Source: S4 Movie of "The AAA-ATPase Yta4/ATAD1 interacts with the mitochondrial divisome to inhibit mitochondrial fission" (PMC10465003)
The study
The authors work with the fission yeast Schizosaccharomyces pombe and ask whether Yta4, a protein of the mitochondrial outer membrane (Msp1 in budding yeast, ATAD1 in humans), has a role in mitochondrial shape and dynamics. They compare wild-type cells with cells lacking the yta4 gene, with and without FCCP, a chemical that uncouples mitochondrial oxidative phosphorylation and depolarises mitochondria.

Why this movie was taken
It is the wild-type, 0 μM FCCP condition of a set of four (wild type or yta4 deletion, 0 or 0.5 μM FCCP). Living cells are stuck to a polylysine-coated coverslip in a flow chamber and imaged by spinning-disk confocal microscopy right after the medium is replaced. The single grey channel is Sdh2-mCherry, which labels mitochondria; cell outlines are not marked. Frames are probably maximum projections of 11 planes, as in the related figure. One frame per minute; the printed clock runs from 0 to 17 min. No scale bar is visible.

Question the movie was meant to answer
How do the shape, number and arrangement of mitochondria in wild-type cells behave over time without FCCP?

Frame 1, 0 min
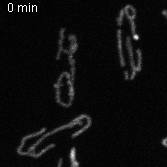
Each rod-shaped fission yeast cell here holds a small set of tubular mitochondria, seen through Sdh2-mCherry, a complex II subunit on the matrix side of the inner membrane. In other work on this yeast, Dnm1 cuts the tubules, fusion proteins of the outer and inner membranes rejoin them, and attachment to microtubules through Mmb1 spreads them along the cell and restrains fission (PMC4457142, PMC10112971). The study asks whether Yta4, an outer-membrane AAA-ATPase, influences this balance, particularly when FCCP collapses the membrane potential. These wild-type cells receive no FCCP, so they show baseline remodelling, including any response to the medium change.

The mitochondria start out mostly elongated and fairly uniform in width, with no general breakup into fragments. In the lower cell, tubules follow the long axis and hairpin around both presumed cell ends, as expected of long tubules enclosed in a rod. The upper-right cell holds several separate-looking lengths, including one short piece, plus a small loop near one tip and a bright knob at a tubule end, perhaps a swelling or a tubule seen end-on. The central mitochondria form a large ring and a cross-linked portion; together they span nearly the same length as the mitochondria of each neighbouring cell, which favours one cell, although a recently divided pair could match. In projection, crossings can mimic junctions, and one frame cannot separate recent fission from stable gaps.

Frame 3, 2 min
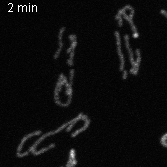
Individual wild-type mitochondria are remodelling within a minute or two, while the network as a whole stays tubular. In the central group, the thin bridge joining two tubules is lost by 1 min, leaving a short stub on one partner. Between 1 and 2 min the tubule running to the ring then acquires a clear gap. Both look like fission, probably by Dnm1, though Sdh2-mCherry reports only the inner membrane, so the outer membrane could still span the gap, and the bridge may have been a mere contact.

In the upper-right cell, the short piece and its long neighbour close most of the space between them. This end-to-end approach could precede fusion, but a faint notch remains and nothing shows that their contents have joined. In the lower cell, tubules slide and bend at the ends, exposing a free inner tip, which suggests that part of the earlier overlap was not a true junction. Without FCCP, local breaks are not spreading into general fragmentation.

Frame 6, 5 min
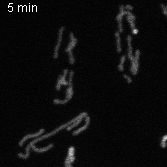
Fission outpaces visible fusion over these three minutes, even without FCCP. Between 2 and 3 min the large central ring opens on one side, and the lower cell's hairpin breaks at the bend near the cell end. By 4 min the long tubule in the upper-right cell has split in two. The new ends then stay apart or separate further, so these are more likely real cuts, probably by Dnm1, than flicker, although focus and the inner-membrane label still limit that reading. The short piece near this tubule drifts away rather than joining it, so its earlier approach did not lead to lasting fusion.

Reconnection is less certain. In the lower cell, the arm's tip looks detached at 3 min and continuous again at 4 min, which could be brief fission and refusion or a dip out of focus. The fragment left by the hairpin break now runs smoothly into the long tubule, by fusion or simple overlap. The pieces remain tubular rather than rounding up, so this could be ordinary turnover or a mild response to medium change or illumination.

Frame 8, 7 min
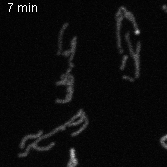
Reconnection now catches up with breakage, so the cuts seen up to 5 min look like part of a reversible fission–fusion cycle. In the upper-right cell, the long tubule that had split by 4 min heals: at 6 min its two halves run together again, while the upper half, which nearly touched the tubule above at 5 min, draws away from it. By 7 min the partners have switched: that upper gap has closed into a smooth tubule, and the lower half is a separate short piece again. This fits fusion at one end and fission at the other, though without a matrix-mixing test, end-to-end contact remains possible. At the cell tip, the small fragment that had drifted off earlier moves close to a different tubule's end without clearly joining it.

In the central group, a thin tubule now bridges the gap between the upper and lower mitochondria. If it is a true connection, both sets share one undivided cytoplasm, which favours a single cell, but overlap could mimic it. The lower cell's tubules mostly slide: its inner arm merges with the main tubule at 6 min and reappears at 7 min, more likely overlap than fusion.

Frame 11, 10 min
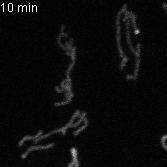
Fission and fusion now run side by side in these wild-type cells, and the network stays tubular. In the lower cell, the long tubule and the curved arm share a branch point until 9 min. By 10 min the long tubule has come off with a free end, while the arm and the tip segment remain as one separate mitochondrion. One limb has probably been cut at a three-way junction, perhaps by Dnm1, though two overlapping tubules sliding apart could look similar. The bend at the opposite cell end also opens into two tips.

In the upper-right cell, the short piece curls, then meets the long tubule end-on by 10 min, while the fragment at the lower tip has become continuous with its neighbour, both consistent with fusion. The inner tubule now reaches the loop at the other tip, by stretching, sliding or joining.

The central bridge persists and smooths, strengthening the single-cell reading, and the upper gap closes into a loop.

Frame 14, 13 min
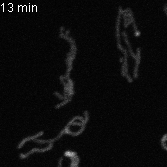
Fusion seems to lead in the lower cell, where separate tubules reconnect, mostly between 12 and 13 min. The two tips at the bend rejoin by 11 min. The short spur on the long tubule and the free arm then converge, and by 13 min they close a ring. The long tubule also bows sideways until its side meets the tip of the lower mitochondrion from which it had separated by 10 min, so it regains this partner at a new place. Its own free end meanwhile meets a different partner, the upper arm, from 12 min. These moves probably combine sliding or microtubule-linked motion with fusion, but only shared contents would prove that the membranes merged.

Elsewhere, breakage continues. In the upper-right cell, the inner tubule separates from the tip loop by 13 min, and the hooked end piece at the opposite tip appears to switch from one long tubule to the other. In the central group, the upper loop reopens and its tubules gather into a thicker cord, while a side piece detaches at 12 min and meets the bundle again at 13. So without FCCP, earlier cuts have not committed the network to fragmentation.

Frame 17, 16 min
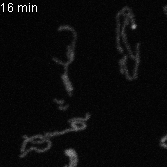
Fission and fusion still run together, with reconnection strongest in the lower cell. There the free tip of the upper arm meets the connecting tubule by 16 min, just as that tubule pulls straight, and the facing tips at the cell end close up again. The ring meanwhile shrinks and folds, so sliding or tension, perhaps along microtubules, is probably rearranging the tubules alongside any fusion.

The central group shows the clearest breakage: its lower end comes away from the thick cord by 15 min, and at 16 min two short pieces lie beyond a wider gap, consistent with fission. A side branch also appears by 16 min, either a tubule swinging out of the bundle or a newly drawn-out one.

In the upper-right cell, the bright knob is cut off with a short stub at 14 min. By 15 min it is back on the tubule and has moved toward the nearby cell tip by about a twelfth of the mitochondrial span, consistent with brief fission and refusion, although a stretch tilted out of focus could mimic the gap. The outer tubule is cut at mid-length by 16 min, while the inner tubule meets the tip loop again and the lower ends touch, part and touch again. Such repeated contacts need not mean completed fusion. The mitochondria remain mostly tubular, still without general fragmentation.

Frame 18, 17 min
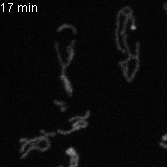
Separation leads in the lower cell and central group in this last minute. In the lower cell, the connecting tubule that had pulled straight shows a narrow gap mid-length, and one side sags into a curve, as if tension had been released. Dnm1 probably makes such a cut, perhaps aided by stretching, but the gap is not fully dark, so a thinned, uncut tubule remains possible. A short free tip stands where the upper arm had met this tubule; it now looks attached to the tubule's stump more than to the arm, so the arm's end may have fused there and changed partner, or merely overlapped. The arm's other end, at the cell tip, parts again from the tip facing it, so that contact at 16 min was probably a transient touch rather than lasting fusion.

In the central group, the hooked tubule at the end away from the two short pieces separates from the cord. The side branch doubles in length and now lies along the opposite side, perhaps drawn out along a microtubule or peeled from the bundle, while the two short pieces meet.

In the upper-right cell, both ends of the cut outer tubule now reach the inner tubule, consistent with fusion to a new partner or mere contact. Over 17 min without FCCP, wild-type mitochondria keep breaking and reconnecting yet remain mostly tubular.

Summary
Wild-type fission yeast keep their mitochondria as tubules whose layout reflects fission, fusion, and movement along the cell. Sdh2-mCherry, in the inner membrane, shows the resulting shapes but not the machinery. From other work, Dnm1 probably makes the cuts, while microtubule attachment spreads and positions the tubules (PMC4457142, PMC10112971).

At 0 min the mitochondria were mostly long, with a large ring in the central group and hairpins in the lower cell. By 5 min breaks dominated: the ring had opened, the hairpin had split and the upper-right cell held several short lengths. By 10 min many gaps had closed, giving a long continuous outer tubule in the upper-right cell and a bridge through the central group. By 13 min the lower cell's tubules appeared joined into a ring-bearing network, and the central tubules had gathered into a cord. At 17 min the cord had opened into a Y with detached pieces, and the upper-right tubules formed a linked mesh. General fragmentation never occurred.

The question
Without FCCP, wild-type mitochondria stay mostly tubular while their number and connections change from minute to minute. They break without rounding up or fragmenting progressively: the upper-right cell has the most separate pieces, about five, at 4 min, and only one or two from 10 min on. The cells do not change in step, since the central group has separate pieces at 17 min while the upper-right cell is well linked.

The movie answers clearly for overall shape and partly for number and arrangement. Only about three cells are fully in view, without outlines, and projected overlaps can mimic junctions. The signal falls by about a third, probably by bleaching, so narrow late gaps are less certain. It cannot show Yta4's role without the yta4-deletion and FCCP movies.

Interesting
1. A bright knob persists in the upper-right cell throughout. It stays near one place on its tubule's end until 14 min, when a gap leaves it alone with a short stub; by 15 min it is reattached and closer to the nearby tip. It could be a swollen tip, a tubule seen end-on or a site held in place. I am confident that it persists, fairly confident of the one-frame gap, and unsure why. Unprojected stacks with matrix, mtDNA and microtubule markers would help separate these.

2. The central tubules collapse from a spread layout into a cord by 13 min, then partly spread into a Y by 17 min. Reversible bundling along microtubules could explain this; rotation or projection could too. I am moderately sure of the rearrangement and unsure of its cause. Imaging tubulin alongside Sdh2, with and without a microtubule-depolymerising drug, would test it.

3. In the lower cell, the connecting tubule straightens by 16 min, then shows a narrow gap and a sagging half at 17 min. Tension might promote fission, as pulling does in mammalian cells (PMC10998583). Confidence is low, since this is one event at the movie's end and the gap is not fully dark. Faster imaging with labelled Dnm1, laser cutting of straight and slack tubules, and a dnm1 deletion would test it.

